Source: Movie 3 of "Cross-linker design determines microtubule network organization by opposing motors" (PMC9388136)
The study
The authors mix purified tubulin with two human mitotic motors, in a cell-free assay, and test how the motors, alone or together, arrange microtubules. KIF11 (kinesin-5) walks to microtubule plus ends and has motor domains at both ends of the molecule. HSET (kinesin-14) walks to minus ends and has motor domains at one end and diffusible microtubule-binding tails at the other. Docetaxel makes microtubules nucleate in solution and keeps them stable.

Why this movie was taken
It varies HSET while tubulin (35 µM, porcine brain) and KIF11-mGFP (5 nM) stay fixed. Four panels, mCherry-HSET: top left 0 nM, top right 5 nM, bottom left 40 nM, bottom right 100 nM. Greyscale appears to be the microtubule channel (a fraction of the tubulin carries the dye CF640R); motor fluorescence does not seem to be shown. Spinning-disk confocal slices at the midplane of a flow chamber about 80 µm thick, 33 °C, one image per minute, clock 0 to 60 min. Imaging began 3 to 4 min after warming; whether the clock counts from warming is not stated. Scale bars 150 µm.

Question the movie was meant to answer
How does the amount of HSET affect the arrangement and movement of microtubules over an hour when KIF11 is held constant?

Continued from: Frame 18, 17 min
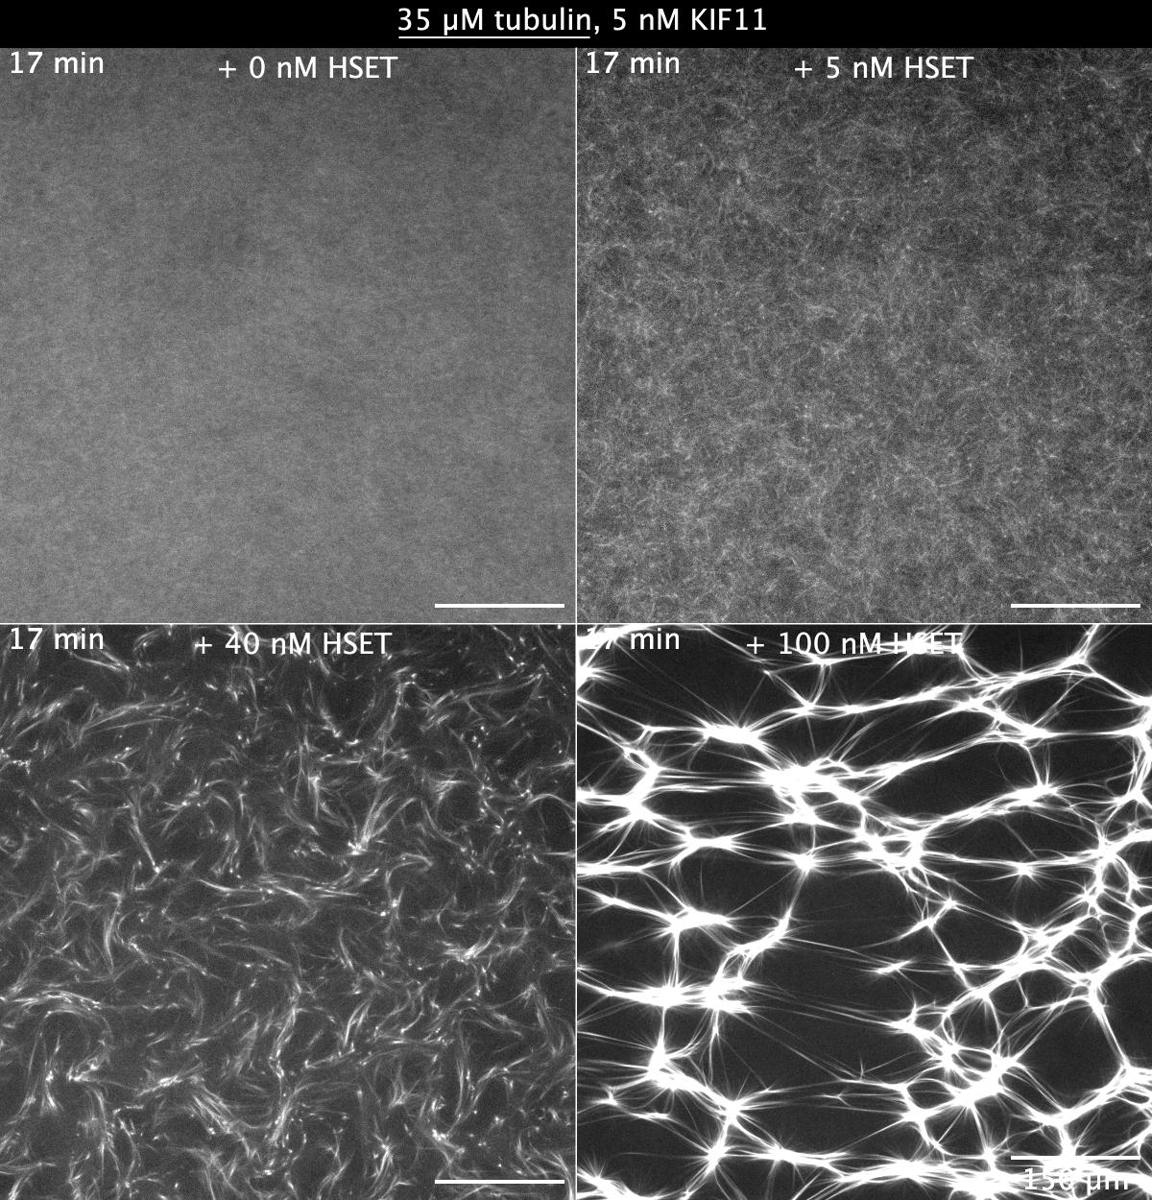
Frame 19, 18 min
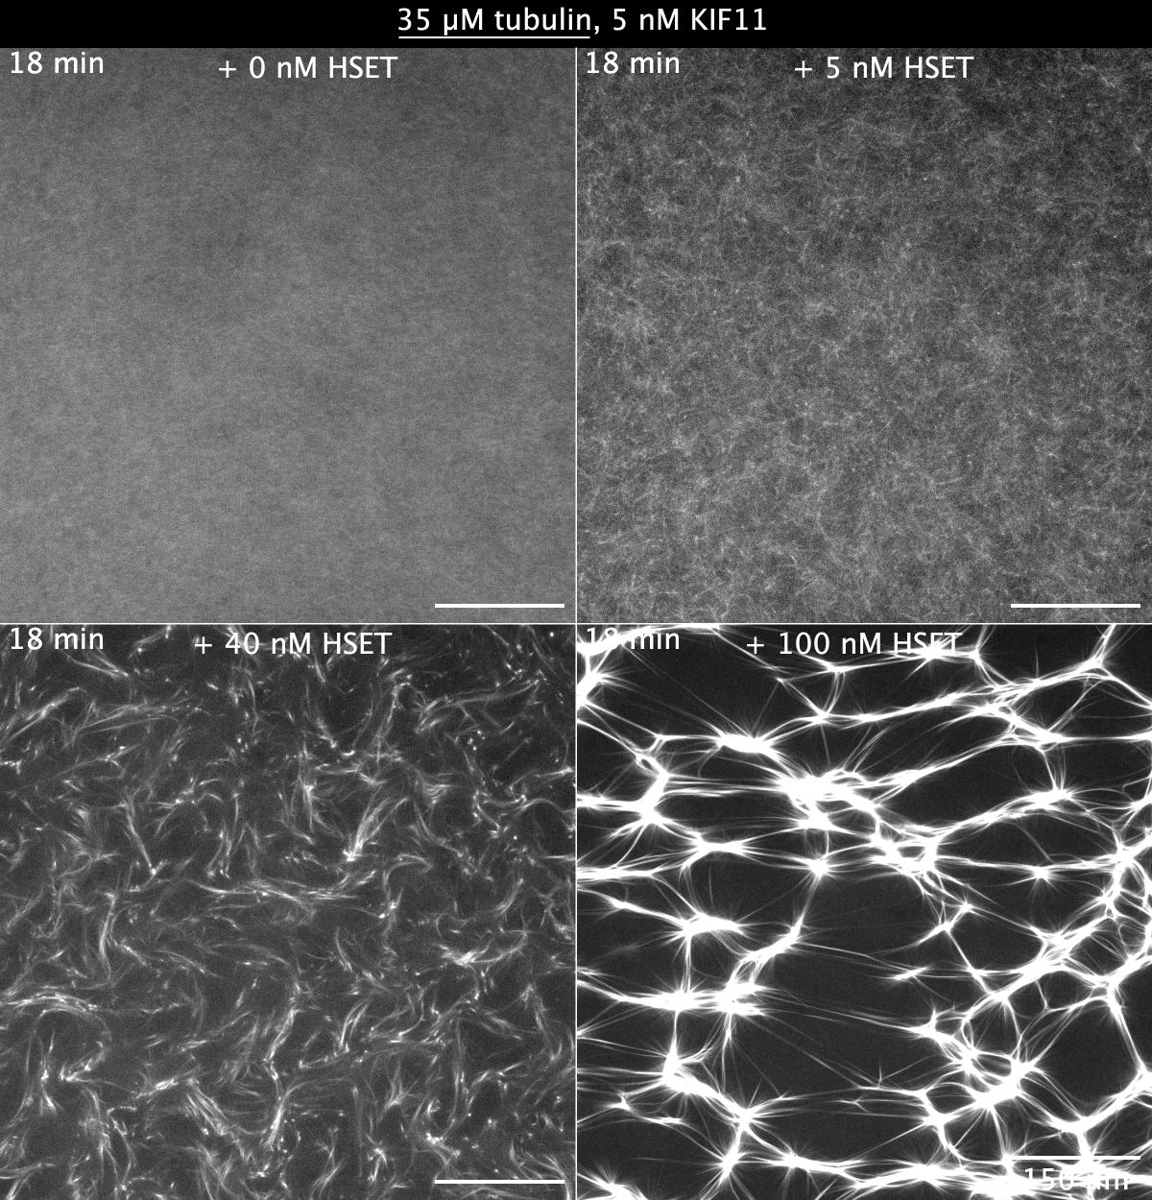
At 100 nM HSET, the network keeps relaxing toward rest. Most junctions move about 14-21 µm along the bundle axis in this minute, against 19-28 µm before. Since 14 min each minute's travel has dropped by a growing share, from about an eighth to a quarter, so driving force is probably decaying smoothly, or drag and crosslinking are catching up with it. A fading flow would also fit.

The network shows no recoil as it slows, and the fine bundles across the meshes stay straight. The earlier stretch therefore looks largely permanent, as expected if microtubules slid past one another and were re-crosslinked by motors, with some tension probably remaining. Stretching in fact continues at a little over 1% per minute, and the lower trailing gap still opens by 8-9 µm, so slippage there is not fading with the transport; a uniformly dying flow would not leave that difference. Upper trailing nodes still shift sideways most, by about 7-13 µm against about 3-7 µm elsewhere.

At 40 nM, local motion is near its strongest so far: bundles shift by about 3-6 µm per minute against their neighbours, on top of a slow drift of the whole field, and merge into longer curved strands. The lower doses do not visibly change.

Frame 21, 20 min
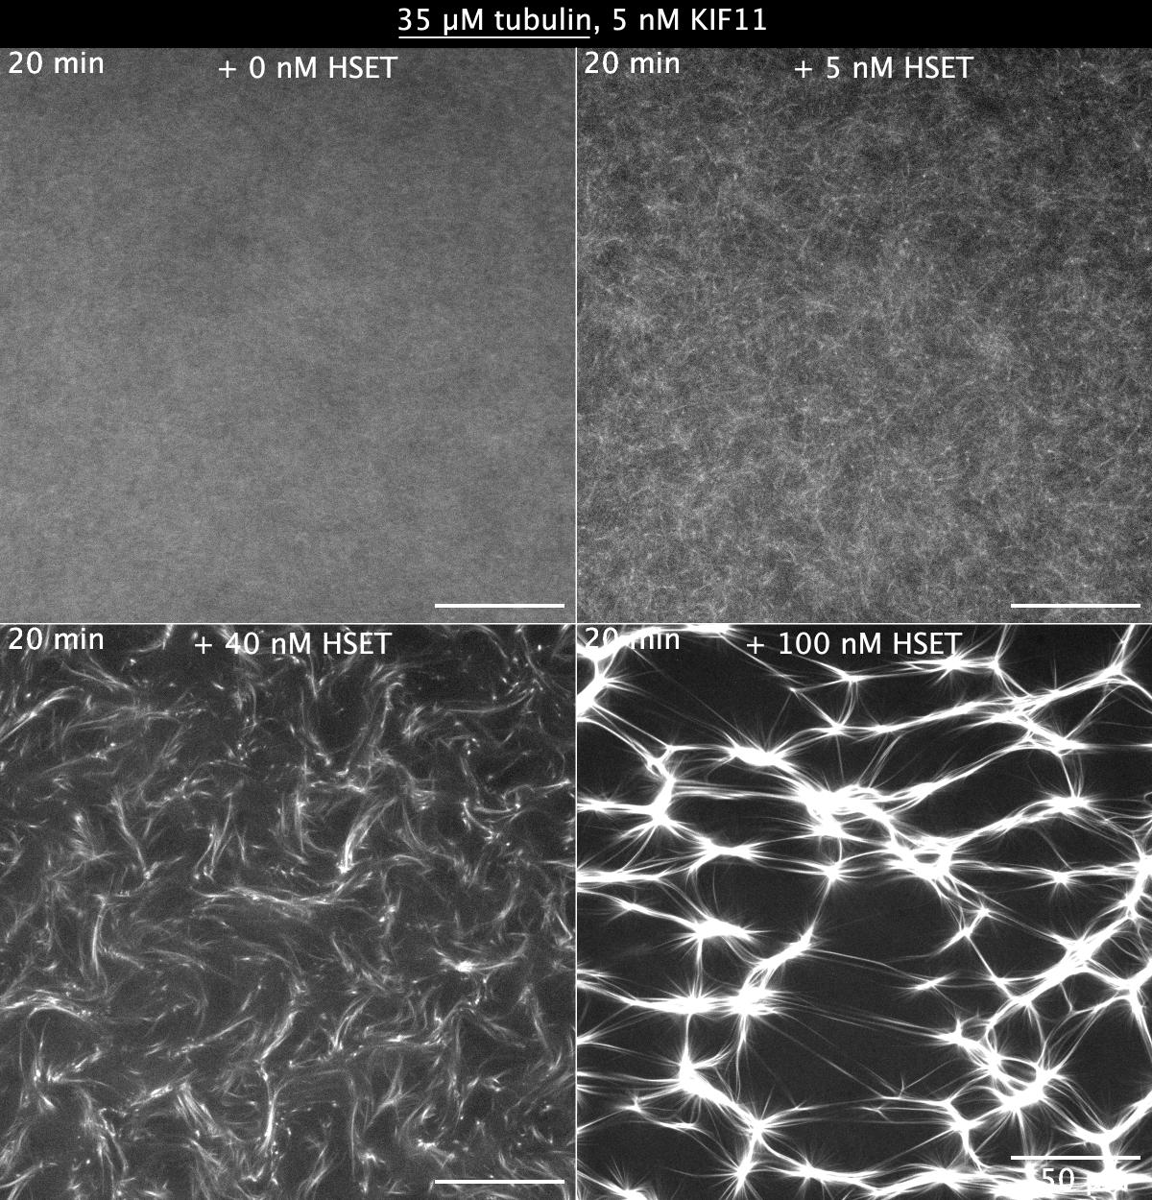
At 100 nM HSET, network transport keeps fading, but the lower gap keeps opening. Many trailing and upper central junctions move only about 10-13 µm in the first minute and 5-7 µm in the second, while the lower central cluster travels roughly 30 µm over both. The gap behind it therefore widens by about 15 µm, or 4-5%, still spanned by fine, straight bundles, so crosslinked microtubules there probably still slide under local pull from the leading side. Uniform fading flow would not explain that difference. The large upper mesh lengthens by only about 3%, so the strain is largest at the gap.

At 40 nM, motors have by now remade the architecture. The short separate bundles of 10 min have merged into longer, curved, locally aligned strands around partly cleared spaces; one strand across the middle is about 150 µm long, and a fan beside it has closed onto a compact focus. Bundles still shift against one another by about 3-6 µm per minute, which a shared drift of about 4 µm per minute does not explain. Without marked polarity, the extension could come from antiparallel sliding or from bundles joining end to end. The lower doses look unchanged.

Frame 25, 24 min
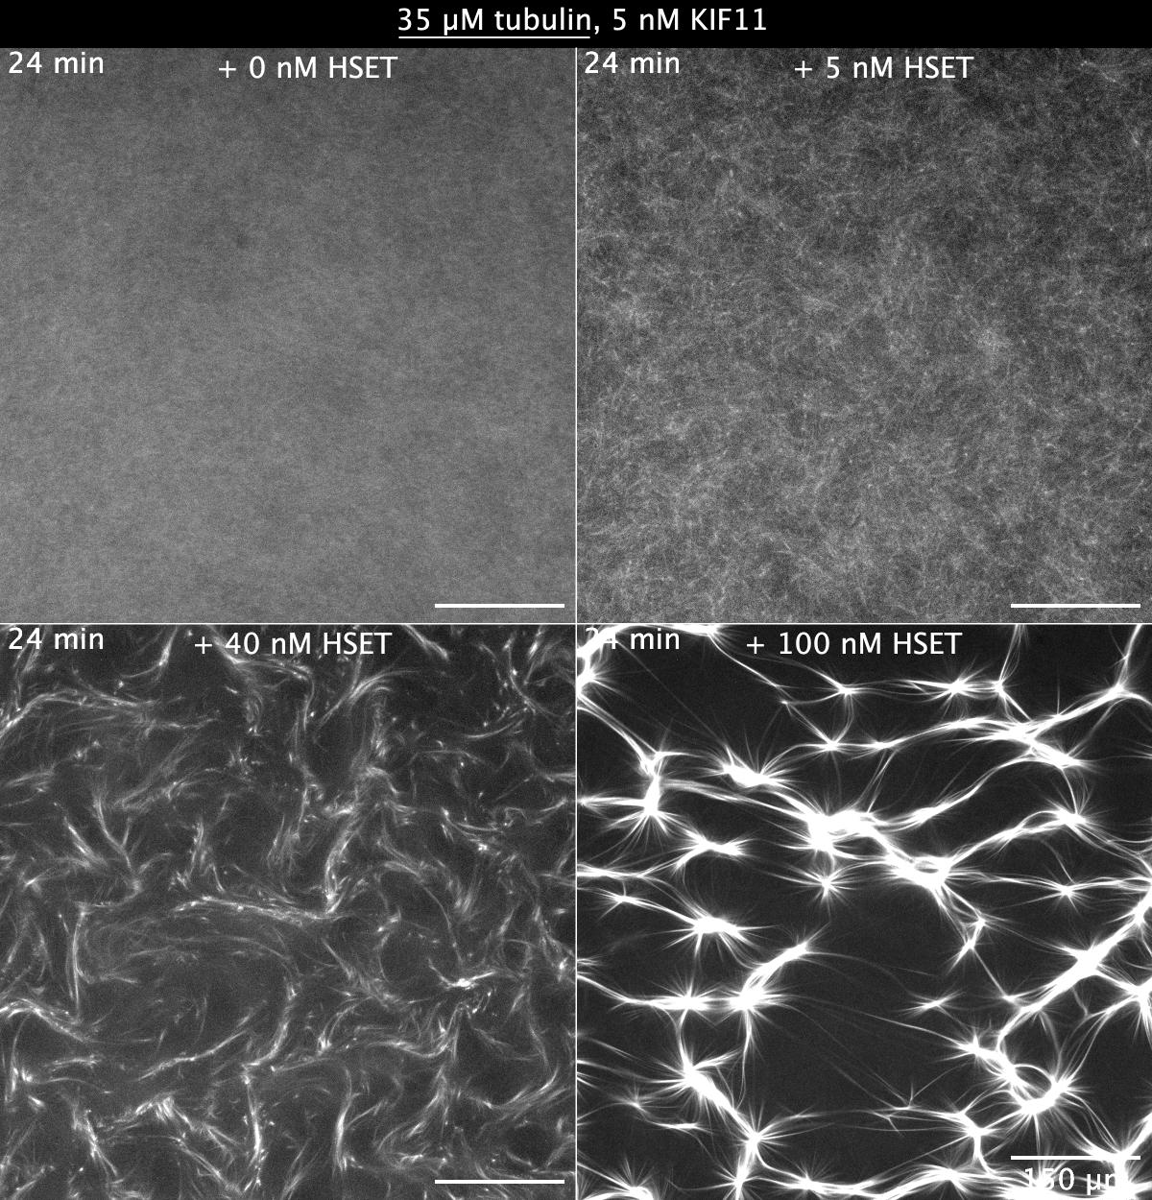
At 40 nM HSET, the curved strands keep extending and joining, although no faster than before. Bundles bend, slide past one another and merge around spaces that clear further, and the strand across the middle lengthens by a few tens of micrometres along the edge of the largest one. A central fan and a nearby focus shift by roughly 25-50 µm in 4 min, but close to half of this is a drift shared by the whole field, now 4-5 µm per minute. Bundles move against their neighbours by about 3 µm per minute. Motors therefore probably still act mainly by local sliding and zipping, while the shared part could be flow or pull from outside the field.

At 100 nM, transport along the bundle axis has nearly stopped, but upper junctions still move about 5-25 µm toward the middle while many lower ones barely move. Neighbouring central bundles zip together, whereas two thin links bordering the large gap disappear, one by 22 min and another by 24 min. They may have slid apart, broken or left the focal plane. Some remaining strands bow, suggesting locally reduced tension. Compact nodes now stand out with radiating strands, but polarity remains unseen.

The two lower doses show no clear change.

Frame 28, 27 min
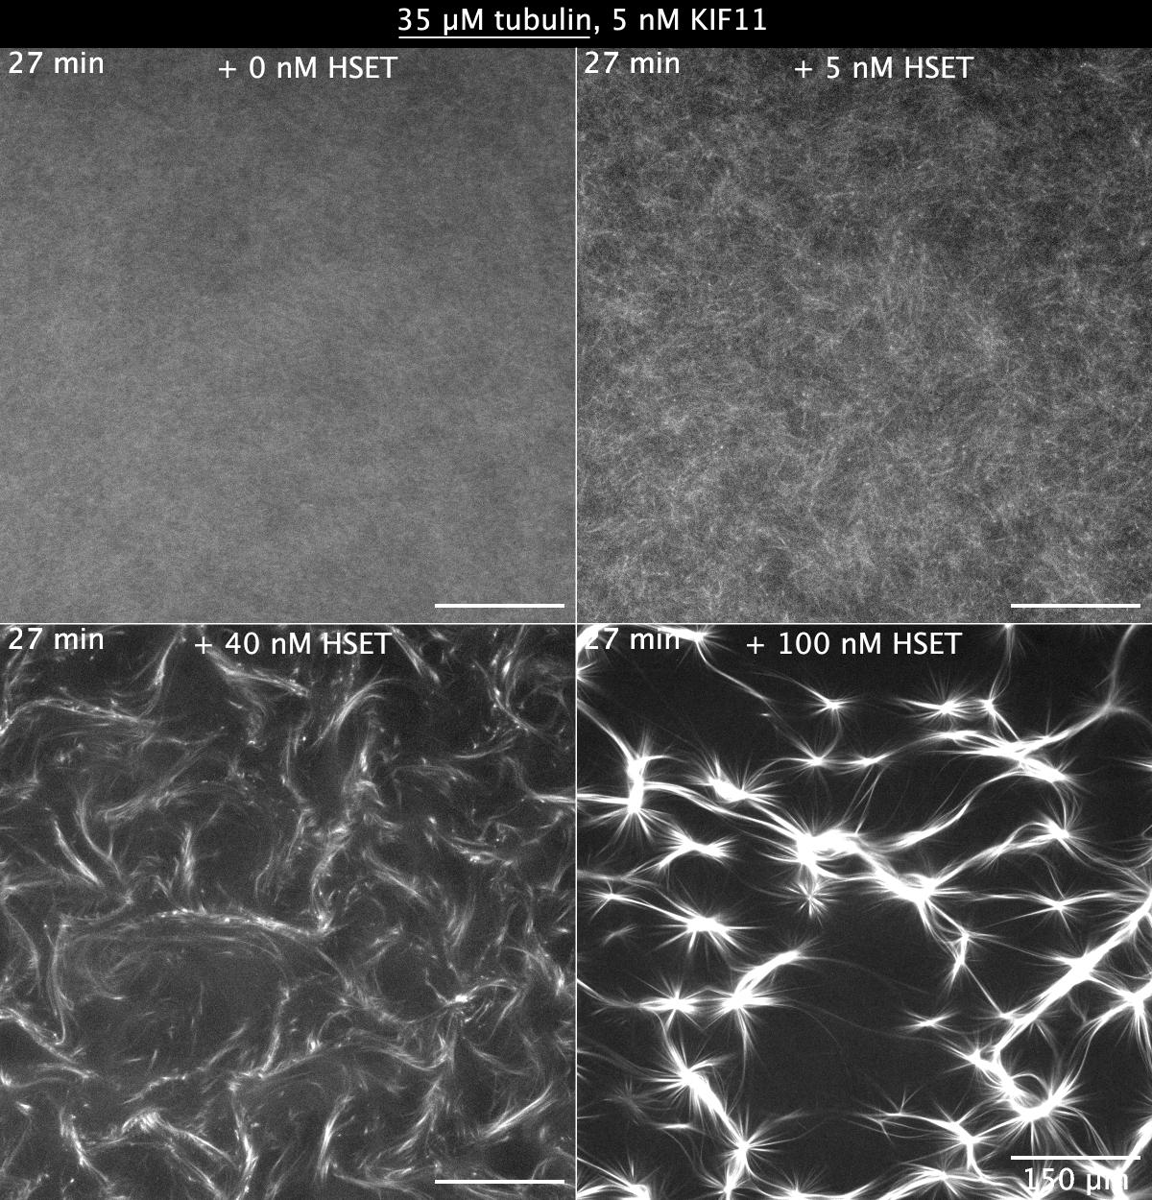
At 100 nM HSET, the network now creeps back the way it came. Most upper and central junctions return about 10-18 µm in 3 min, at a steady pace, while central and leading ones also shift 14-25 µm toward the middle; lower leading strands barely follow. This qualifies the earlier "no recoil" reading, though the return is tiny beside the forward travel. Thin links around the largest gap fade, so loss of leading-side pull probably lets residual tension or contraction behind win; reversed flow is possible but would not by itself explain the uneven motion. A small opening within the central bundle zips shut by 26 min, while several links between nodes thin, leaving more isolated, star-like nodes.

At 40 nM, motors keep merging bundles: the central strand joins neighbours into a continuous arch roughly 300 µm long, bordering a partly cleared mesh. The field as a whole also drifts by about 6 µm per minute, more than bundles move against one another.

At 5 nM, threads begin to lie parallel in faint patches, a first hint of weak alignment; without HSET the haze does not visibly change.

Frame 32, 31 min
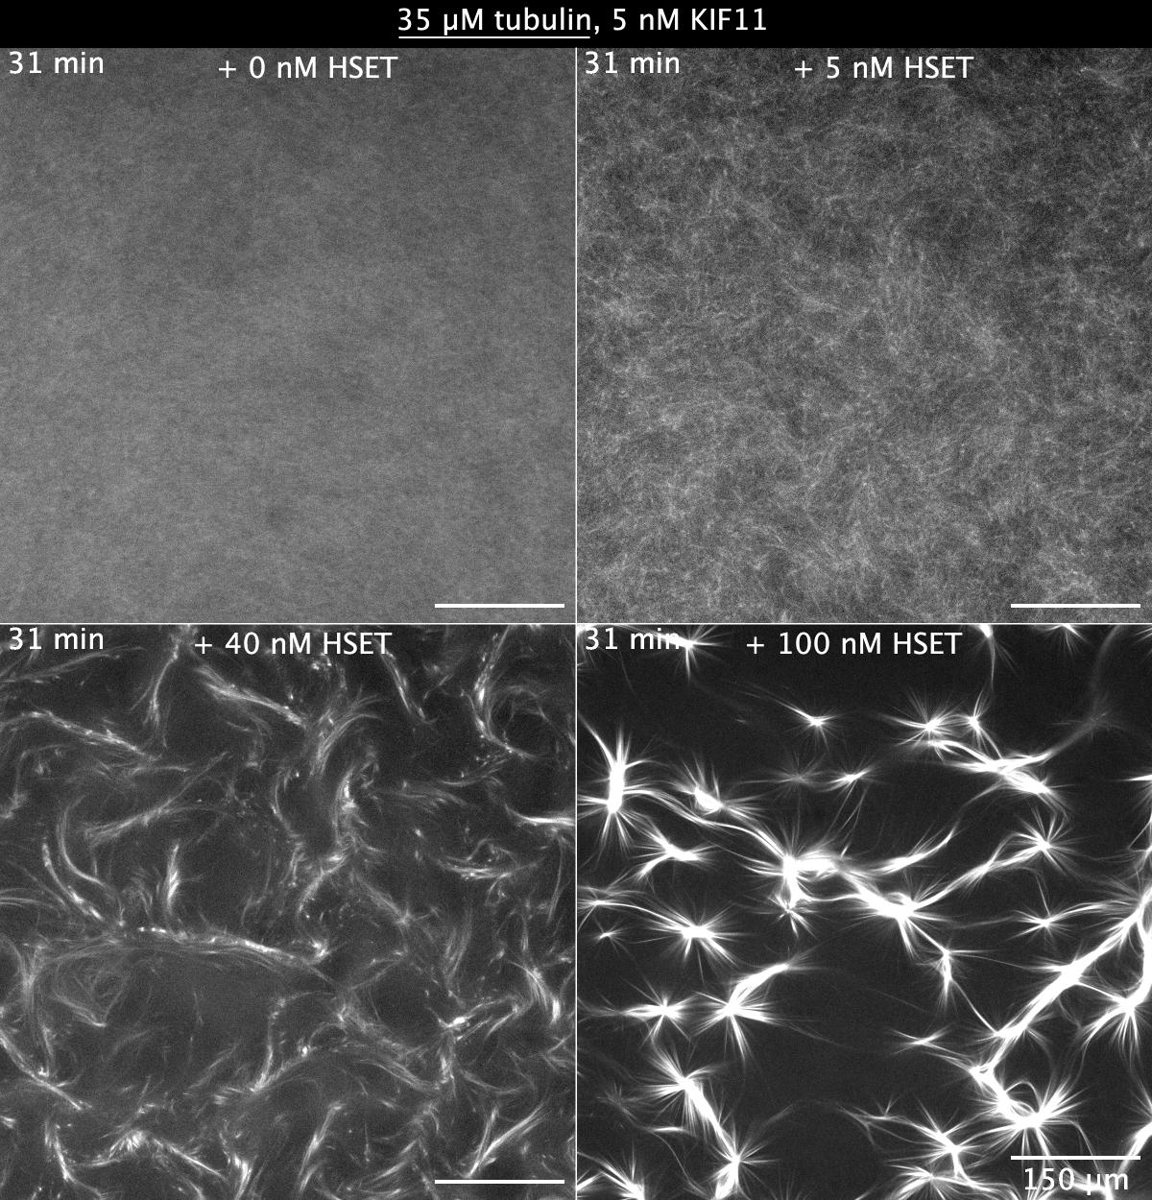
At 100 nM HSET, the network is breaking up from a force-carrying web into compact nodes and short thick chains. Upper and central junctions keep creeping back about 15-25 µm in 4 min while many shift 15-25 µm toward the middle, but lower ones follow less, so the pull no longer reaches all parts equally. A curved bundle from the central node to the upper leading cluster loses its connection by about 30 min, leaving a tapered free end. One small upper node also blurs and dims, more as if it left the focal plane than dissolved. Elsewhere motors still zip bundles: the opening at a lower branch point shrinks to a tiny hole. Local gathering therefore probably outlasts long-range tension; HSET-focused minus ends could explain the radiating strands, but polarity remains unseen.

At 40 nM, the long arch flattens and a bundle above becomes continuous with it, so bundles still join. Most of the motion is now common to the whole field, about 25-30 µm in 4 min, and carries the arch toward the cleared mesh, so it looks more like drift than force spreading through new connections.

At 5 nM, the faint parallel patches persist; without HSET the haze looks unchanged.

